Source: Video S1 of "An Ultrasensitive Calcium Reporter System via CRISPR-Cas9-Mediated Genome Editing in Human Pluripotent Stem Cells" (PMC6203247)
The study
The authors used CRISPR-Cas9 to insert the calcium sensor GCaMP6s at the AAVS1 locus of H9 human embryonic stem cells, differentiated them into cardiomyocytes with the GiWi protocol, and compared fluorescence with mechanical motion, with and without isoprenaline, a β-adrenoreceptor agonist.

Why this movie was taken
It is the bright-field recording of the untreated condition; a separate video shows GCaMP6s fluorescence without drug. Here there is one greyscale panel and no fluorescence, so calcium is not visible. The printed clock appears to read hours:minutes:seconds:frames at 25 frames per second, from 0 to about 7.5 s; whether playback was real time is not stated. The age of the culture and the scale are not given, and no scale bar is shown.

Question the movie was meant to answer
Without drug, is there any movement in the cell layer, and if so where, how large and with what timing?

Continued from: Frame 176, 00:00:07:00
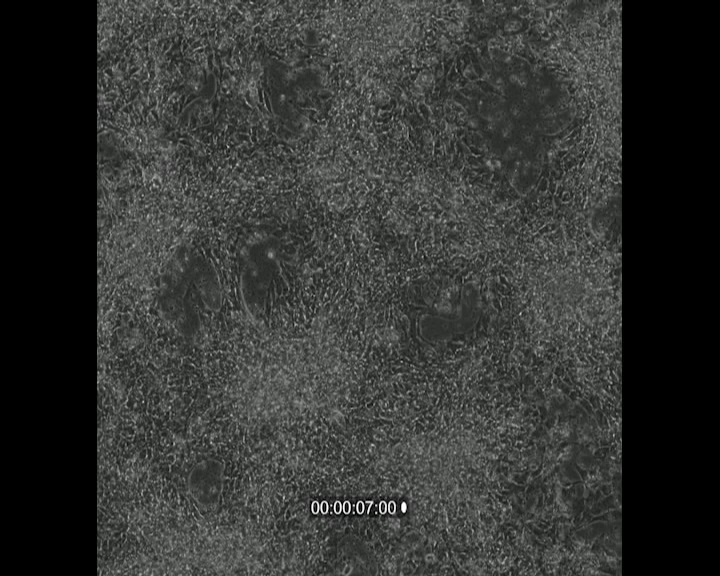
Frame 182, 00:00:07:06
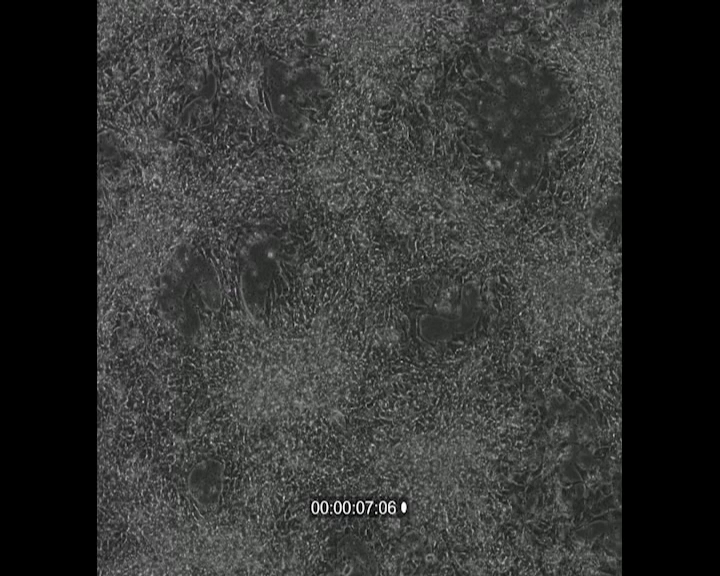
The sheet remains in diastole over this 0.24 s of clock time, with no sign that myocytes have started to shorten. The rim of the central smooth patch, the elongated cells curving beside it and the dense layer below keep their spacing at every step. The bright rounded cell in the right-hand paired patch edges slightly further along its one-way path, independently of the rim.

If playback is real time, 0.24 s would hold the whole rise of a beat like the two seen, so no contraction began early in this interval. The myocytes are about 1.9 s past their last onset, well short of the 3.5 s that separated the two beats, so continued rest is what a steady slow rhythm would predict. In that pause cross-bridges should be mostly off and the membrane drifting slowly toward threshold, although bright field reports neither calcium nor voltage.

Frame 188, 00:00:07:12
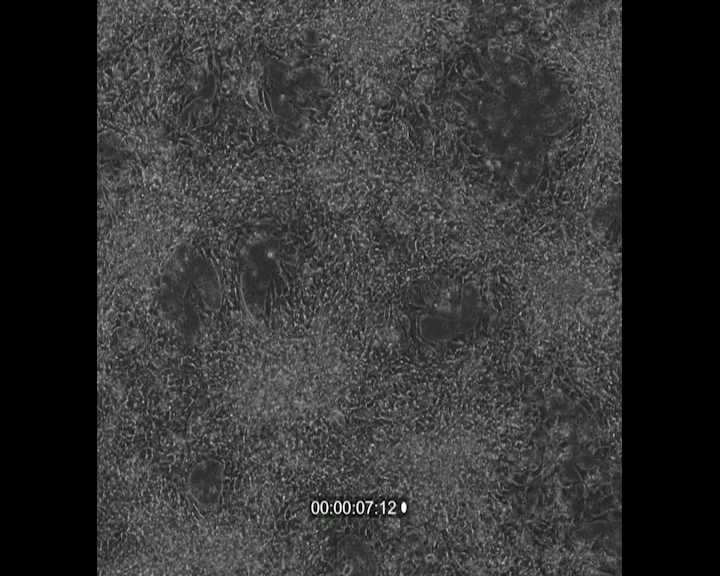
The sheet makes no beat in this last 0.24 s of clock time and is still in diastole as the recording ends. The dense layer between the paired smooth patches and the small oval patch keeps its pattern at every 0.04 s step, and the oval rim and the curved cell edge above it neither approach each other nor recoil.

About 2.2 s have passed since the second contraction began, less than the 3.5 s between the first two, so the absence of a third beat says nothing against a steady rhythm. Over the whole 7.5 s, then, this probably untreated layer beats twice on its own, with small but sheet-wide shortening, long pauses and full mechanical recovery. Isoprenaline, by raising cAMP, would be expected to steepen pacemaker depolarisation, load the stores and speed relaxation, so the length of the pause recorded here is the natural baseline for testing it.

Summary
This probably untreated sheet of human stem-cell-derived cardiomyocytes beats spontaneously, slowly and together. It rests until clock 01:20, contracts from 01:21, holds a plateau to 02:08 and is largely relaxed by 02:11. It rests again until 05:07, contracts from 05:08, holds to about 05:20 and is largely relaxed by 05:24, then stays in diastole to the end. The movement is small and easily missed by eye, but it is directional, reversible and nearly identical in the two beats. Pacemaker depolarisation, L-type calcium entry, store release and myosin would produce it; gap junctions would make it near-simultaneous. Bright field shows only the mechanical result.

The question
Yes, there is movement without drug. It involves most of the dense sheet and is largest in the crowded cells above the paired patches, beside the largest smooth patch, and where the upper edge of the thinner lower-right region meets the dense layer. Patch interiors hardly move. Peak displacement is about a quarter of the bright rounded cell's width, and much less in most places; local convergence and stretch are mostly within about one per cent, because opposing pulls partly cancel. With no scale, size in micrometres cannot be given. If the clock is real time, onset to plateau takes about 0.2 s, a whole beat about 0.6 s, and the two onsets are 3.5 s apart, near 17 per minute. Only one interval is seen, so regularity is not tested. The companion GCaMP6s recording, which appears to show the same field without drug, has calcium transients 3.7 to 3.9 s apart, close to this rhythm. The bright-field recordings taken to be drug-treated beat about every 2.0 to 2.3 s, as β-adrenergic stimulation would predict.

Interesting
1. The dense cells below the paired patches move early, then slide back while their neighbours still hold, in both beats. Stronger neighbours may stretch them: similar multiphasic contraction occurs in monolayers on rigid dishes, attributed to differences between cells in calcium and force [PMC9299844]. I am confident of the movement, less of its cause. The same sheet on a soft gel, with simultaneous GCaMP6s and displacement mapping, would test it.

2. At the plateau, areas with large calcium transients in the companion recording tend to converge, and areas with small ones tend to widen. The link is modest and the recordings were not simultaneous. Blebbistatin should abolish the motion but leave the calcium rise, if contraction causes it.

3. The smooth patches show almost no calcium transient in the companion recording and barely move inside, so they are probably gaps or flat non-muscle cells. Staining for nuclei, cardiac troponin T and vimentin would decide.

4. The bright rounded cell slides one way by one to two of its own widths, without stepping at either beat, and several bright specks elsewhere drift the same way. Slow flow carrying loosely attached cells or debris is likelier than beating or crawling. Stopping the medium's movement and adding a viability dye would test this.

